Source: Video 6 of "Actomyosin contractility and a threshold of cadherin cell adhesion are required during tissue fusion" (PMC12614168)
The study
The authors dissect the midface of mouse embryos, culture it as an explant and live-image F-actin where the medial and lateral nasal processes meet during upper lip development. They also use drugs and mouse mutants to test what actomyosin and cell adhesion do there.

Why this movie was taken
It is the vehicle (DMSO) control for explants given the ROCK inhibitor Y-27632. The tissue is from a wild-type embryo at 10 tail somites (roughly E10.5), embedded in agarose with culture medium at 37°C; DMSO was added 1 h before imaging. The single channel (cyan-white) is SiR-Actin, a live probe for F-actin. One panel, a 3D rendering from laser scanning confocal stacks (40x oil). Clock is h:mm:ss, 0:00:00 to 10:01:25; the paper gives 10 or 20 min intervals. Scale bar 20 µm. The probe signal rises over time and display thresholds were adjusted during movies, so brightness is not directly comparable between frames. The frames do not label which side is the medial or lateral process.

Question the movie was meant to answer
With vehicle only, how do F-actin distribution and tissue shape change over time where the two nasal processes meet?

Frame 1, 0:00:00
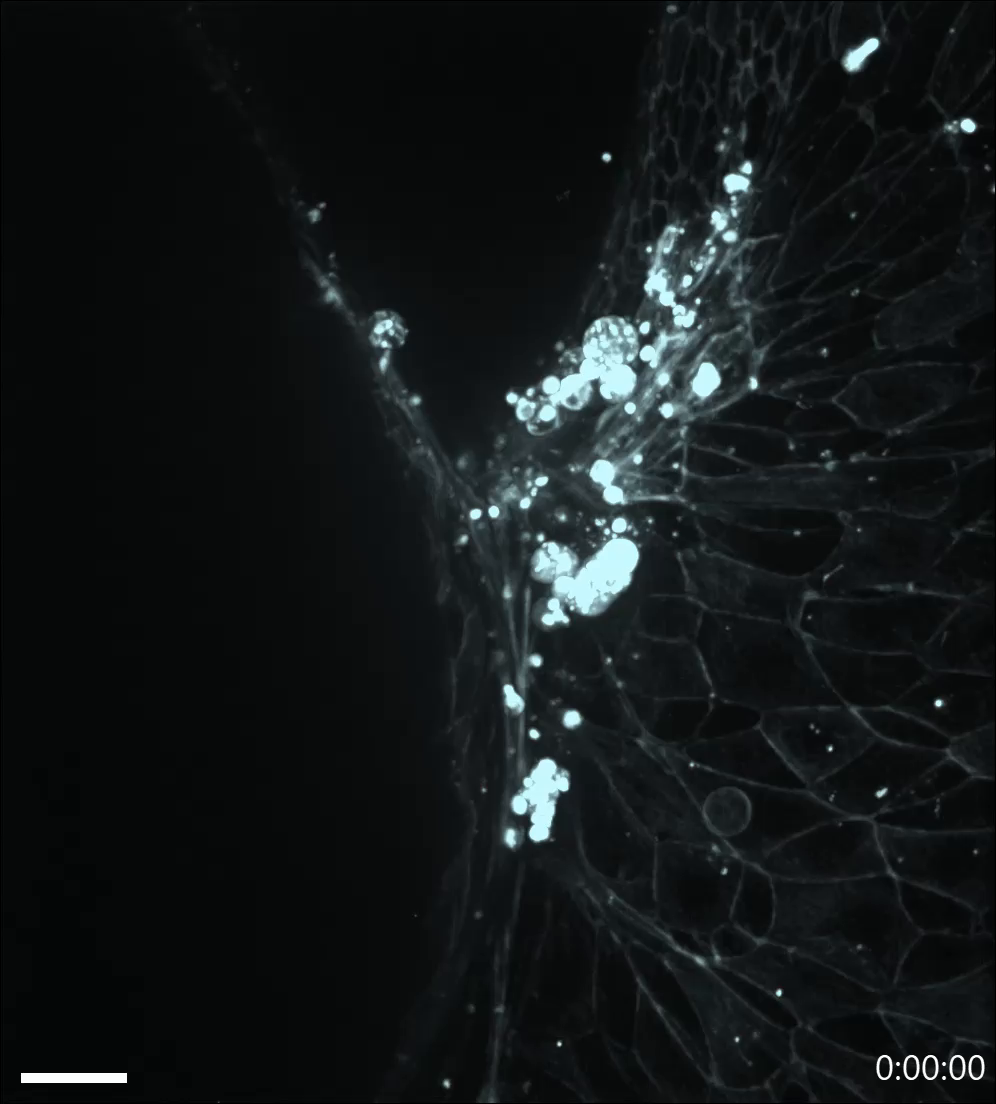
The upper lip forms when the medial and lateral nasal processes, mesenchyme-filled swellings bordering the nasal pit, meet and their epithelia join into a seam that is later removed. Work on lip and palate fusion shows that the surface cells (flat periderm over a basal layer) are rearranged, extruded or lost there, and that actomyosin can draw such tissues together. ROCK promotes myosin II contractility, so this vehicle control shows what the tissue does with that pathway uninhibited.

At the start the processes already meet: their edges converge into a V-shaped notch, with a seam-like groove running away from its apex. SiR-Actin outlines broad, flat cells on the better-resolved process, probably periderm, while much smaller, tightly packed cells line its edge beside the open gap, perhaps nasal pit epithelium. Near the junction, cells are narrow and elongated, and actin-rich strands run along the groove and fan into the neighbouring sheet. This alignment suggests tension, though a still frame cannot show it. Clusters of rounded, intensely labelled bodies sit at the notch and along the groove, probably extruded or dying cells and their fragments; their blebbed shapes fit apoptosis, but no death marker is present. The opposite process is mostly dark, probably because its surface is steep or out of range, so its cells cannot be judged.

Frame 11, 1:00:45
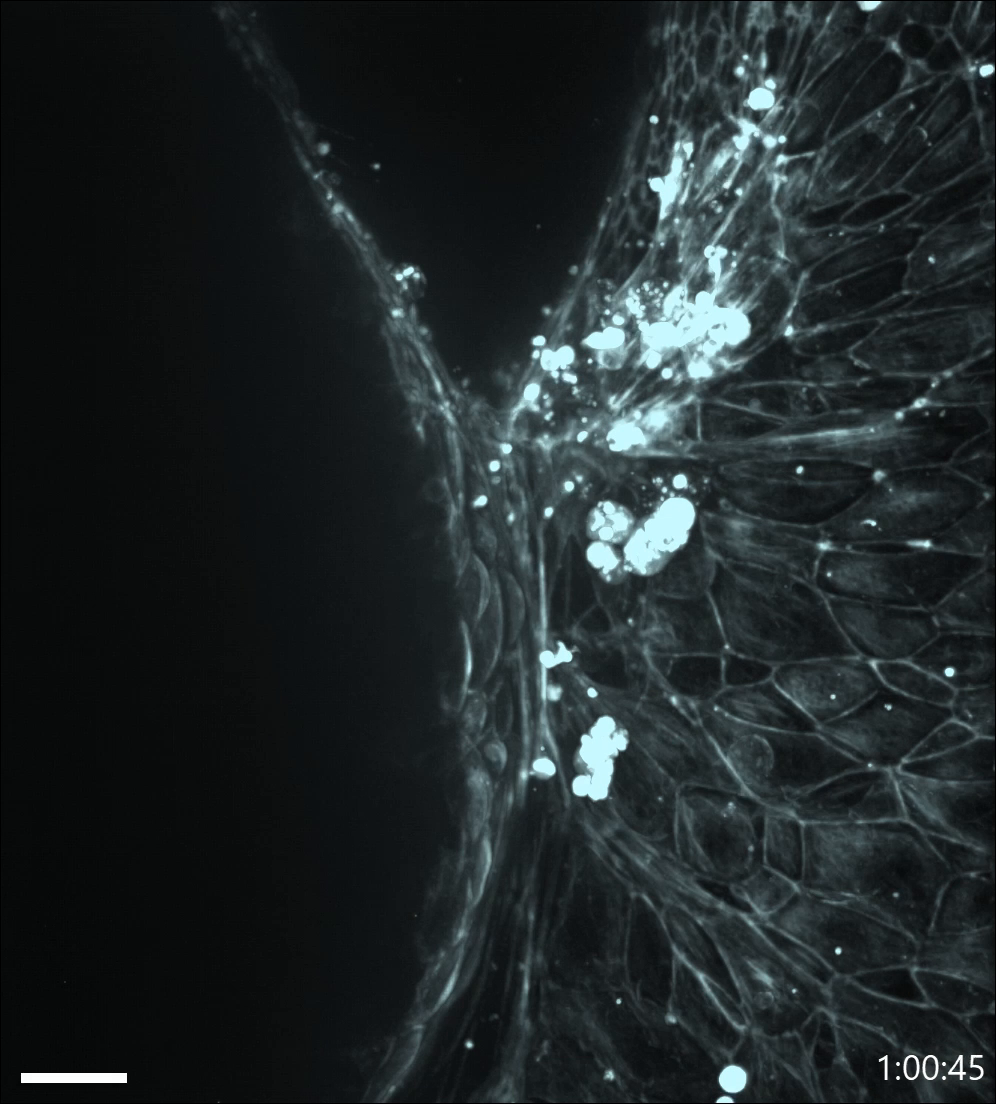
The joined epithelium is being drawn toward the open gap and elongates, while cells around the junction become more clearly aligned. The notch apex moves about 11 µm toward the gap, but the cells flanking it move just as far, about 10–13 µm, and those farther along the groove only about 7 µm. The seam behind the notch therefore lengthens by a few micrometres, mainly by stretching or growth; new joining is not clear, and debris partly hid the apex at the start.

On the better-resolved process, the packed cells bordering the gap now form a straighter edge running into the apex, and a thick F-actin bundle extends from the junction into the flat sheet. Such convergence suggests pulling on the junction, probably by actomyosin, though rising probe signal exaggerates how much F-actin has been added. Narrow, lens-shaped cells are now visible between the processes, perhaps because the groove is becoming shallower.

The large vesicle-filled body near the notch breaks into small fragments, supporting cell death. Other clusters shift from the groove onto the sheet, as expected of loosely attached remnants.

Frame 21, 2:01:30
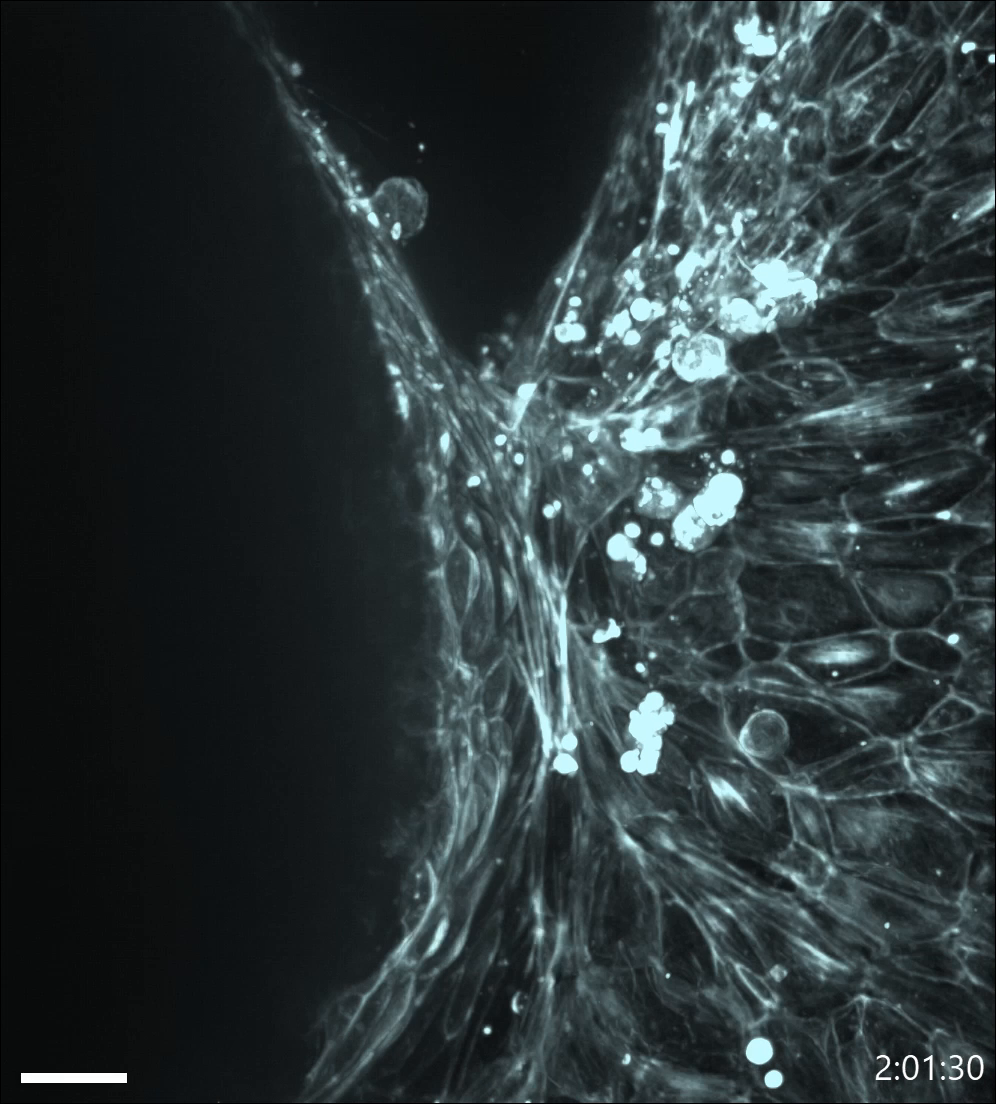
The epithelium at the junction is gathering F-actin into cables along the seam, as if cells on both sides were being drawn into one tensile band. The single thin strand beside the groove becomes several thick parallel bundles, running from the notch to a pinch point where cells below fan outward. In the flat sheet, several cells gain internal F-actin bundles, many pointing toward the junction. These mostly follow long axes the cells already had, since the sheet's overall alignment does not rise, and probe signal may brighten them. ROCK-dependent myosin II pulling is a reasonable guess; force and myosin are not imaged.

The notch moves another 3–6 µm toward the gap, but only as far as the cells beside it, so further joining is not evident. Lens-shaped cells on the opposite process and remnants on the sheet move about 10 µm apart, and more narrow cells appear between them, consistent with the groove becoming shallower.

A rounded, actin-rimmed body about 10 µm wide now projects from the opposite edge into the gap and could be an extruding cell. Another, about 9 µm wide, stands out in the sheet; it has been there since the start without dividing, so extrusion is likelier than mitosis.

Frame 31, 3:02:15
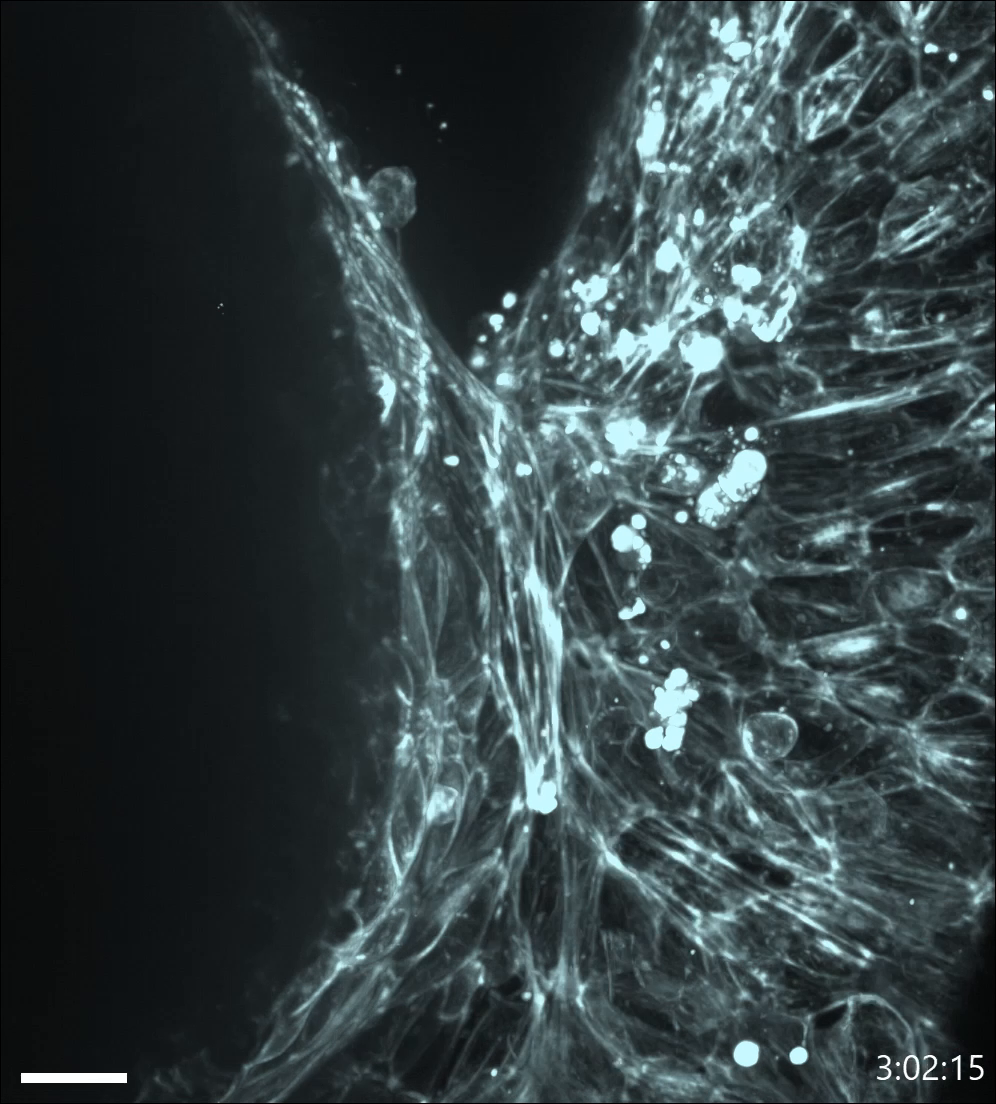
The seam epithelium is consolidating its F-actin cables into a longer, continuous tensile-looking band, now running from near the notch to the pinch point. The pinch point, with remnants still attached, shifts about 7 µm away from the gap, while remnants on the neighbouring sheet shift about 5 µm the opposite way, so the tissue is deforming as well as drifting. Cells on the two flanks again move apart, further exposing the narrow cells between them. The notch itself makes no clear advance, although the gap just above it narrows slightly.

In the flat sheet, cells beside the junction look narrower and point toward it, and many below gain parallel, stress-fibre-like bundles. A curved F-actin strand joining cable to sheet sharpens, which suggests load, probably from myosin II. Cell outlines fade locally, perhaps as surface cells thin or are lost.

The rounded cell in the sheet stays undivided, making mitosis still less likely, and gains bright spots inside. The body on the opposite edge keeps its size of roughly 10 µm and remains attached, so it is neither shed nor reabsorbed.

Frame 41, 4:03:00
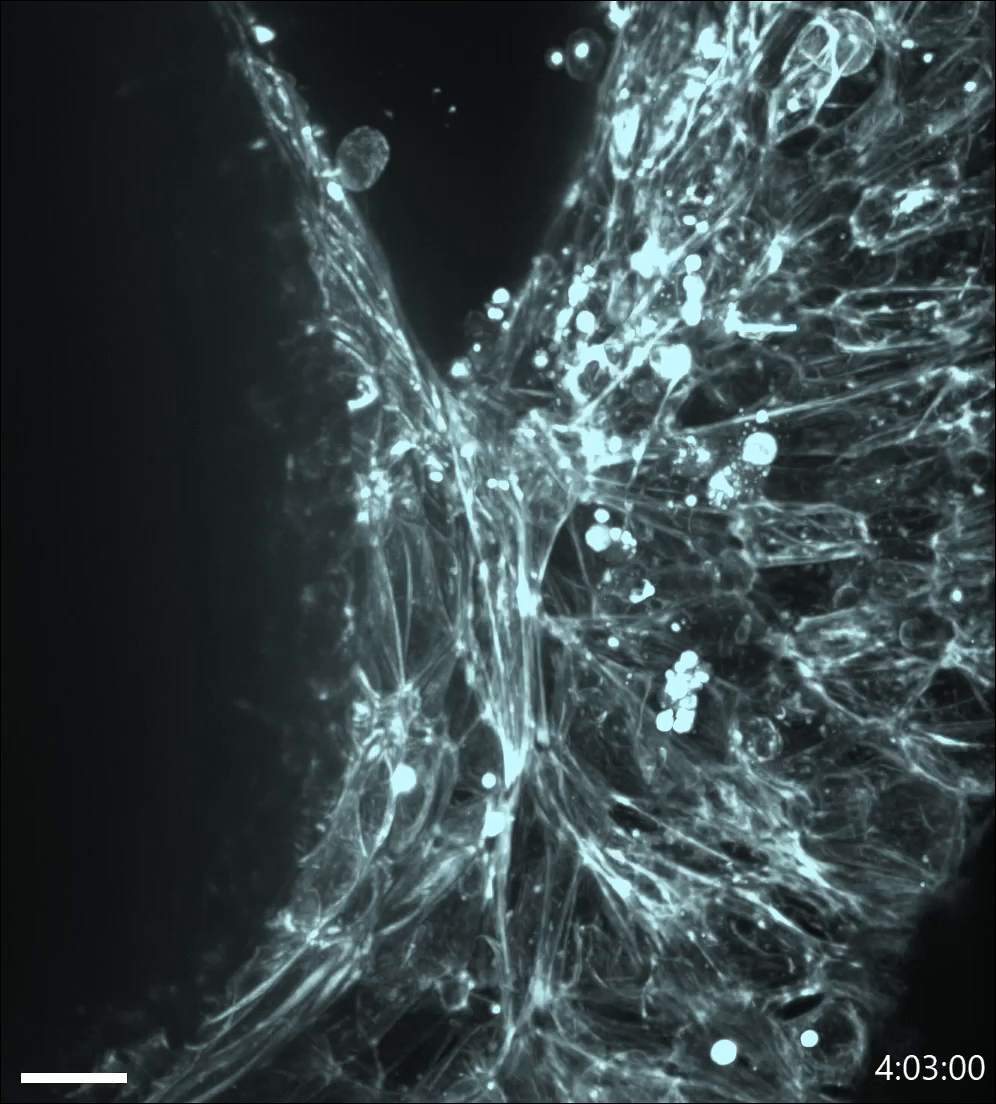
The seam epithelium keeps its F-actin band under apparent load, but the dense edge at the notch starts to retreat from the gap. F-actin-rich cells that reached up into the notch pull back by several micrometres while the tissue farther along the seam shifts slightly the other way, and only a thin, weakly labelled layer dotted with rounded bodies is left bridging the corner. The seam may be shortening near the notch, or its bridging surface cells may be thinning.

The flanks also spread: a star-shaped convergence of bundles on the opposite process and the remnants on the sheet separate by about 8 µm, and the narrow cells between that process and the band widen. The groove is probably still flattening, although tilting could contribute, because the sheet's far corner begins to drop from view.

Within the band, F-actin concentrates at a knot where the curved strand and sheet bundles insert, probably a reinforced adhesion site transmitting myosin II pull. The remnants at the pinch point slip about 8–10 µm beyond it, so they are poor markers of its movement.

The sheet's rounded cell fills with smaller rounded compartments without dividing, favouring cell breakdown. New rounded bodies beside the gap suggest continuing extrusion.

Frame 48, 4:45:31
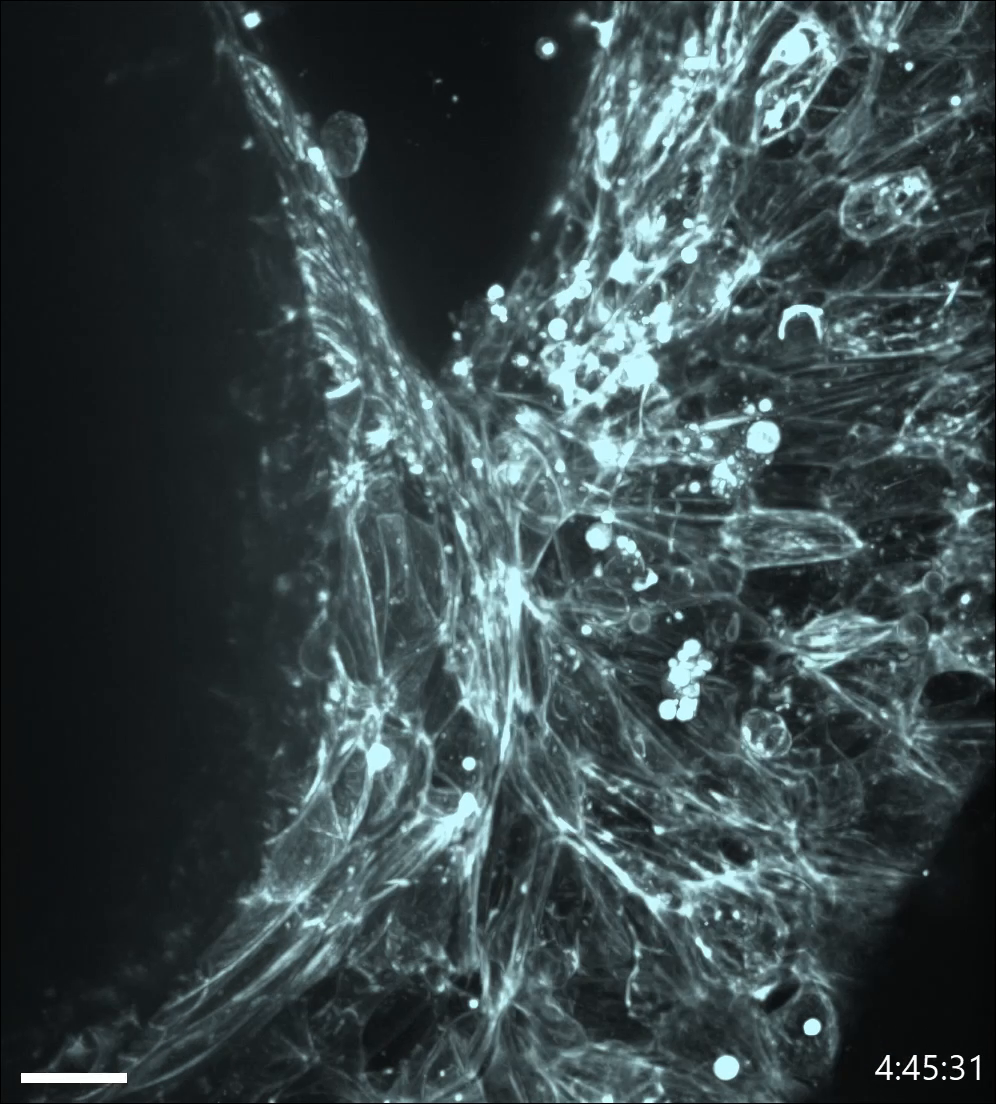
The seam epithelium is remodelling its F-actin band rather than simply lengthening it. The long parallel cables become shorter and more frayed, the bright pinch point loosens, and F-actin stays concentrated in a broader patch around the knot. The curved strand there bows into an arch, and the long straight bundle from the sheet is no longer continuous. Tension has probably been redistributed or partly released, perhaps by actomyosin turnover or cell exchange, though a change in imaged depth could contribute.

The flanks still separate, by about 5 µm between the star-shaped convergence and the sheet remnants. The notch does not recover: its dense edge stays pulled back, with the thin layer still bridging the corner. Meanwhile a dark front crosses the sheet's far corner although cells just inside it hardly move, so the sheet is probably curving out of the imaged depth there rather than retracting.

In the sheet, several flat cells become sharply outlined, and two near mid-sheet taper into spindles packed with parallel bundles; they may be contracting and loosening from neighbours. The older rounded cell becomes a ball of several compartments, and bodies beside the notch merge into an irregular, intensely labelled cluster, both fitting breakdown of dying cells.

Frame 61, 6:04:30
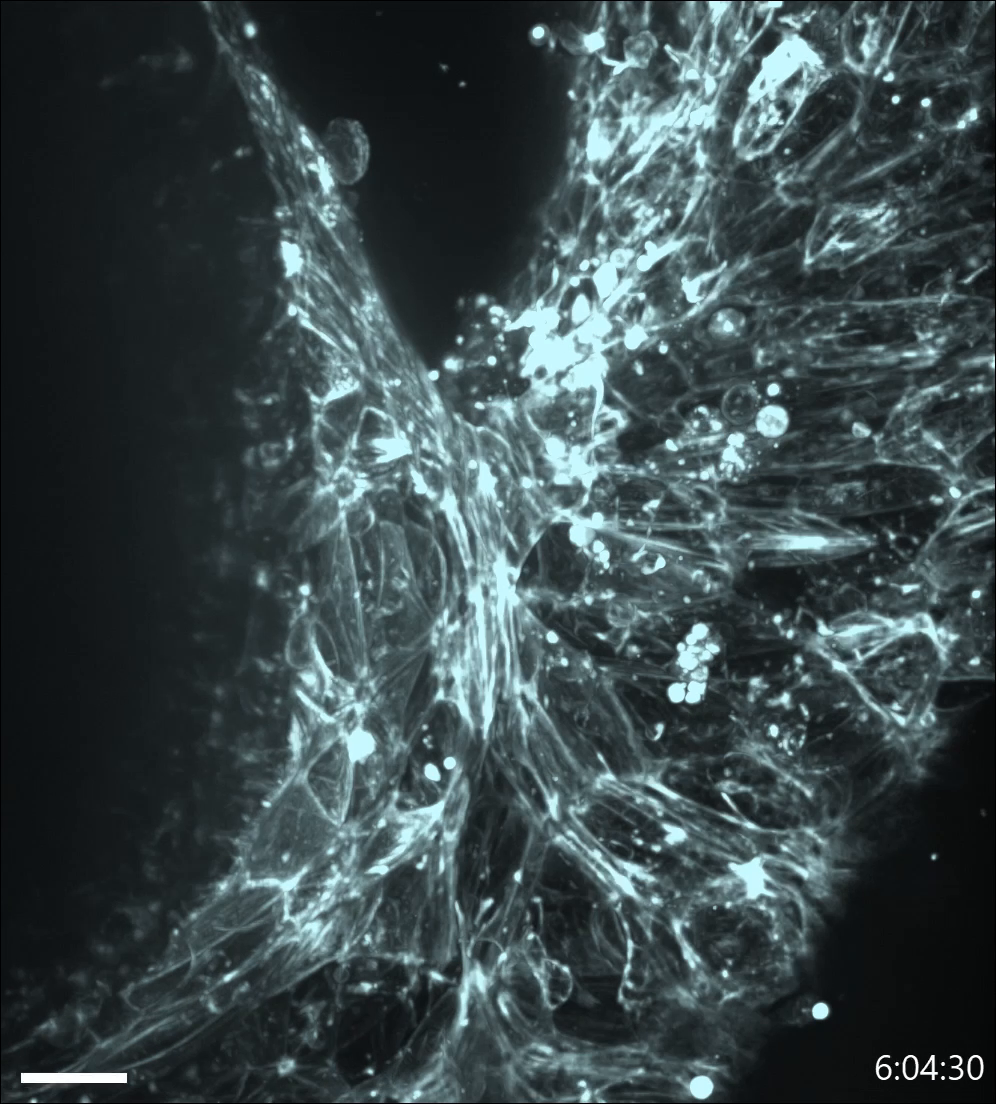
The seam epithelium rebuilds its F-actin band, so the fraying, which deepens until about 5:20, is a remodelling phase rather than lasting release. Parallel cables again run from the notch through the knot to the pinch point, joining bundles along the opposite process's edge above and fanning into both flanks below. Their alignment suggests that tension is shared along the whole junction, probably through myosin II, though force is not imaged. The arched strand still inserts at the knot.

The star-shaped convergence and sheet remnants separate by about another 5 µm. The notch does not advance, and the thin layer bridging its corner fades late in the interval, leaving a more open, rounded edge. The dark front at the sheet's far corner sweeps in by about 10 µm over nearly stationary cells, so curving or tilting of the tissue out of the imaged depth could account for part of the apparent spreading.

In the sheet, one spindle cell narrows to roughly a third of its width with little shortening as its internal bundles merge, consistent with lateral contraction or partial loss from view. The other is replaced by a broader, angular outline with thick edge bundles, arguing against simple shedding. The older rounded cell breaks into fragments, and bodies beside the notch gather into a denser cluster, probably dying cells and debris.

